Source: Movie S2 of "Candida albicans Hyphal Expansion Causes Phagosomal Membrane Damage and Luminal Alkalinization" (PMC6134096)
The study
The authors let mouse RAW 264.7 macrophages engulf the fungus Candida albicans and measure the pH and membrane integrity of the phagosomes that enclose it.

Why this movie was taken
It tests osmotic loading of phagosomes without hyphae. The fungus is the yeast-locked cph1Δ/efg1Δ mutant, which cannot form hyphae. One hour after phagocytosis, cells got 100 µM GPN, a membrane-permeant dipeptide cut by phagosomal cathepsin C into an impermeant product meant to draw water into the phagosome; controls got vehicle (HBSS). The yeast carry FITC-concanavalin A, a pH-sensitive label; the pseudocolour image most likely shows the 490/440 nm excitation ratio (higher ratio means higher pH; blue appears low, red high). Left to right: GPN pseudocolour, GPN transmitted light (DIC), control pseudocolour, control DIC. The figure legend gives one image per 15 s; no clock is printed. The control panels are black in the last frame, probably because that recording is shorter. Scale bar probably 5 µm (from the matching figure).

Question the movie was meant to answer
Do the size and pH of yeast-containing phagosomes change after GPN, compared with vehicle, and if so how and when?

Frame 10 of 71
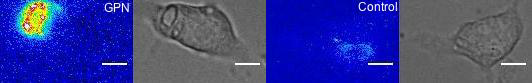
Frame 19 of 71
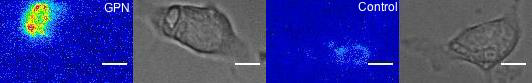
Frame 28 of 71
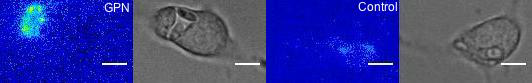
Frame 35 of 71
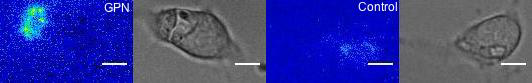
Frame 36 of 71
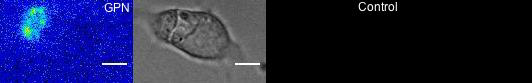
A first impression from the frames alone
One phagosome loses acidity twice: the first loss reverses fully, the second persists to the end. Frames: FITC on the yeast jumps within about one interval near frame 5, holds, falls back to its starting level at about frames 19-22, stays low to frame 47, then jumps again by frame 48 and remains high to frame 71. The two high plateaus look alike, as do the two low levels. Knowledge: V-ATPases can re-acidify a lumen once a leak closes; GPN can also neutralise acid as a weak base. Inference: the phagosome may switch between a sealed and a leaky state, with repair working once and then failing. A single progressive osmotic rupture would not predict full recovery.

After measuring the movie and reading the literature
Yeast compartment loses acid, recovers, swells, loses again
In the single drug-treated macrophage filmed, the pH signal around a swallowed yeast jumped, returned to its starting level about four minutes later, stayed low while a clear space grew beside the yeast, and jumped again when that space was largest; why the first jump happened is not known.

What cannot be tested comes first. There is one GPN cell, no raw 490 or 440 nm trace, no stated addition time, no leakage dye and no cathepsin C control. The sequence is seen; its causes are inferred.

A macrophage encloses swallowed Candida in an acidic compartment. Movie S2 asks whether drawing water into it with GPN makes it lose acidity. The first reader's observation holds in 1 of 1 GPN cell. The signal index is 84 at the start, 175 in frames 5-17, 81 in frames 23-47 and 158 to the end. Both rises take one interval; the recovery takes 60-90 s. The vehicle cell shows no jump in 35 frames. The jumps do not fall on the large focus or brightness steps, and background does not double, but the halo scales with the object, so an acquisition cause keeps about 15%.

The transmitted light adds an order of events. No clear space is seen beside the yeast early in the first plateau; frame 8 is sharp and shows none. A space is present from frame 22, grows to 23-24 pixels by frames 45-49 and shrinks to about 10 by frame 70. Frame 22 also has a focus step, so onset late in the first plateau is not excluded. Growth through frames 25-47, at baseline signal, and shrinkage after frame 48 do not depend on that.

The second loss therefore fits leak or rupture at maximal distension, if the space belongs to the yeast phagosome. For the first I lean, at 45%, to a leak that closed, since Movie S4 shows reversible jumps without GPN. The likeness is loose: recovery here is about three times slower in seconds, and the S4 ece1-null cell does not return to its starting level. Weak-base action of GPN is close behind at 30%; its reported alkalinisation was sustained, which counts against it. Repair, and its failure, are not shown.

The paper says only that GPN phagosomes expand and alkalinise within 20 min; Figure 5 shows another cell with a one-way rise. Figure 6 and Movie S4 already describe reversible flashes before lasting breaks in hyphal phagosomes, with the tear-and-repair reading. That paper is the nearest known result. What is left as new is one flash-like episode in a GPN-treated, yeast-locked phagosome and its place before clear swelling.

I score it a new case of a known kind. The deciding experiment is GPN against non-cleavable D-GPN, with addition time marked and a leakage dye beside FITC, in many cells.

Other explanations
1. GPN entering as a weak base, then pump recovery with osmotic swelling: about 30% for the first event. For: follows four baseline frames, precedes clear swelling, NH4Cl raises phagosomal pH in 1 s in this paper (Fig 2E), GPN raises lysosomal pH without cathepsin C (PMC6382017). Against: that rise was sustained; 100 µM is lower than the 200-300 µM used there; addition time not given; the Fig 5 cell rose gradually, intermediate at 7 min.
2. Optical or acquisition artefact: about 15%. For: intensity-like halo, raw channels unavailable, slight background rise. Against: background does not double, no large DIC step at the jumps, graded fall.
3. Fusion/fission with a less acidic compartment or transient pump stop: about 10%. Against: a pump stop alone should alkalinise slowly; bafilomycin took about 1 h for partial effect in fibroblasts.
4. Single progressive rupture: <5%; contradicted by 25 frames at baseline.
5. "Repair worked once and then failed": compatible, untested; the record ends 6 min after the second rise.

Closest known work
Nearest: PMC6134096 (opened): reversible pH flashes precede lasting alkalinisation, same dye and cell line; hyphal growth, no GPN. Left as new: a flash-like episode in 1 GPN-treated, yeast-locked phagosome, and its order relative to swelling.
PMC6382017 (opened passages): GPN raises lysosomal pH without cathepsin C or acute rupture; HEK lysosomes; sustained.
PMC7972315 (opened passages): GPN is a weak base raising lysosomal and cytosolic pH in fibroblasts; its calcium effect attributed to lysosomes.
PMC7713255 (opened passages): lysosome fusion preserves Candida phagosome integrity; no GPN.
PMC11698090 (opened passages): ratiometric lysosomal pH probe; GPN response over 25 min; LLOMe damage; lysosome populations.
PMC6199499 (opened passages): commentary on the source paper.
PMC7224388 (not opened, abstract): lysosomes recover after LLOMe damage.

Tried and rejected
- Large stage, focus or brightness step as the cause of the jumps: rejected.
- Global gain step: unlikely, background does not double, but not excluded without raw channels.
- Clipping alone making the plateaus look equal: unlikely by medians, though maxima are clipped.
- Bright-pixel count and automatic gap width as swelling measures: the first rejected, the second usable only up to about frame 26, because DIC contrast changes sign.
- Two compartments changing at different times: rejected, both lobes change together.
- Movies S1 and S3 as replication: not usable, no pH signal.
- My earlier wording that the recovery "matches" S4: narrowed, it is about three times slower in seconds.

